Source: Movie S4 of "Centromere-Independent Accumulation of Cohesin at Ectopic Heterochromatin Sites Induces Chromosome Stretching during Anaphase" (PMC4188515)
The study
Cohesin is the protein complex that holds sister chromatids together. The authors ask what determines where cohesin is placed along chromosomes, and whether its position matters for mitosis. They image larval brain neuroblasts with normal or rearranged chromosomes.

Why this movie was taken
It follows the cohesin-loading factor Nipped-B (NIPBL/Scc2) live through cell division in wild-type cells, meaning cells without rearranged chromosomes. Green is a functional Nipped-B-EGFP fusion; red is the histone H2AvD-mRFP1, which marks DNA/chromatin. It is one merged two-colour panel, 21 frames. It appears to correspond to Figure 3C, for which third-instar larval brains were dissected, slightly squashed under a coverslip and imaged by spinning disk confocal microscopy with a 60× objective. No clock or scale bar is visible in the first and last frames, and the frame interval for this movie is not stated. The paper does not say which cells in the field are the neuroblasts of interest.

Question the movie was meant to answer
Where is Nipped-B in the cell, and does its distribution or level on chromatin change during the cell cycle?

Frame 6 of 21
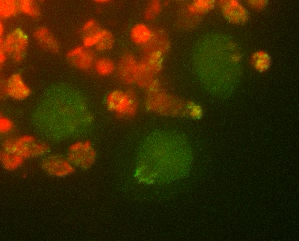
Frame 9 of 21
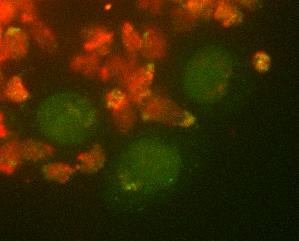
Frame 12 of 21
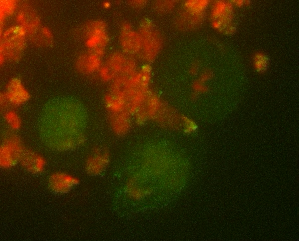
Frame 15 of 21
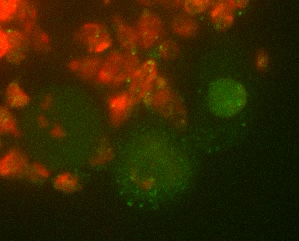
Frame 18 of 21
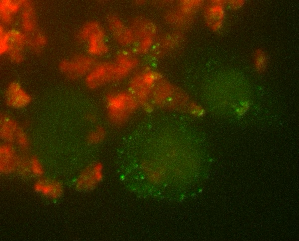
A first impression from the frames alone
Nipped-B enrichment on chromatin is lost while the nucleus is still bounded. Seen: slight Nipped-B enrichment over H2AvD patches at frame 10 is gone by frame 13, when condensing H2AvD patches lie in a still Nipped-B-rich, bounded nucleus; dispersal through the cell is seen only at frame 14. The earlier notes estimated the enrichment at about 30% falling to none. Inference: release from chromatin and loss of the nuclear barrier are separable steps, so the loader may be actively removed in prophase. The case rests mainly on one cell, and drift could contribute.

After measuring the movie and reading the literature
Cohesin loader leaves chromosomes before the nucleus opens
In two of two fly brain stem cells filmed as they entered division, the protein that loads cohesin stopped being concentrated on the condensing chromosomes while it was still confined to the nucleus, one or two frames before it spread through the cell.

Nipped-B, the fly cohesin loader, is concentrated on histone-dense chromatin in a neuroblast nucleus before division. The first reader saw that mark vanish in the left-hand cell while the nucleus was still closed, and proposed that release from chromatin and opening of the nucleus are separate steps, perhaps by active removal. The causal part cannot be tested here: there is no envelope reporter, z-stack, FRAP or kinase inhibitor.

The observation holds in 2 of 2 cells followed through entry. In the left cell the green excess over H2AvD patches is 27% at frame 10, then 15% and 12%, and 0.1% at frame 13, a drop of 20 points (95% 10-32), robust to mask choice and an injected signal. Chromatin contrast rises meanwhile, and nuclear retention is at its strongest (ratio 2.69); only at frame 14 does green fill the cell. In the upper-right cell, enrichment falls by 11.5 points (5-19) to about zero at frames 9-10, before dispersal at frame 11. The central cell, filmed only from prophase, shows a small residue of 1-6%. Red bleed-through is negligible.

Some measurements cut the other way. Pre-entry enrichment is not steady: 4-8% in the left cell at frames 2-6, and 4% in the other at frame 7, some intervals reaching zero. So the rise and fall at frames 7-13 partly reflects which chromatin lies in the plane. The prophase values are still lower than these weak frames (differences 6.9 and 11.9 points, intervals above zero). Focus change is not excluded.

For comparison, in one Movie S1 cell Rad21 remains on condensed chromosomes while the nucleus is still bounded, and the same measure never falls to zero; Fig 2A agrees. That the loader leaves before pericentric cohesin is an inference across movies.

The paper says the loader is 'absent upon mitotic entry', and its Fig 3C prophase still already shows condensed chromosomes in an evenly green nucleus. Rhodes and colleagues (PMC5621834) saw human Scc2 leave chromatin in prophase by live imaging, even without Wapl, and suggested mitotic kinases. What is left is a measured fly example with a lag of one to two frames, about 5-10 min if the interval inferred from Fig 3C is right. Real in this small sample, and essentially known.

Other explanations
1. Focus drift or nuclear rotation takes bound heterochromatin out of plane. For: patches move between frames, pre-entry enrichment fluctuates, z-sampling of S4 is unstated. Against: H2AvD contrast rises as green falls, in both cells. Not excluded without z; about 12%.
2. Different chromatin sampled: pericentric patches early, whole condensed chromosomes late. For: arms brighten on condensation. Against: top 5% H2AvD pixels also give -4% at C13; hot spots fall without any mask. May inflate the size; about 5% as sole cause.
3. A small residual bound pool. A remaining slope of 0.3 would have been detected; a few percent could persist, as A1 suggests. Limits 'complete', not 'drop'.
4. Bleed-through: excluded. Bleaching: net nuclear green is steady or rising in C, 33.5 to 37.7: excluded.
5. Barrier already partly open: no leak of Nipped-B, but it is a very large protein; permeability to small proteins untested.

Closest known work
PMC5621834 (Rhodes 2017 eLife; relevant passages opened): live Halo-Scc2 in HeLa 'dissociates from chromatin in prophase and is excluded from chromosomes during mitosis', confirming Watrin 2006; it does so also without Wapl, so independently of cohesin release; mitotic kinases suggested. Same: live prophase release. Differs: human cells; passages read do not measure order against barrier loss.
PMC4188515 (source; opened): absence at mitotic entry in these cells.
Watrin 2006: cited there; not found in search, not opened.
PMC4031387, PMC3765518: abstracts only; meiotic Nipbl.
Left as new: a measured fly example with a 1-2 frame lag before dispersal in 2 cells.

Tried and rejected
Bleed-through; field drift; bleaching; filter/mask choice and insensitivity at C13. First segmentation had misplaced seeds and was discarded. S1 intensity percentiles were uninformative and were replaced by the same enrichment measure: Rad21 47-126% over frames 9-19 with no fall to zero, but r only 0.22-0.48, on processed images and with an approximate mask. S3 cannot time entry. The idea that low enrichment by itself marks prophase was rejected, because C2-C6 and B7 are also low.

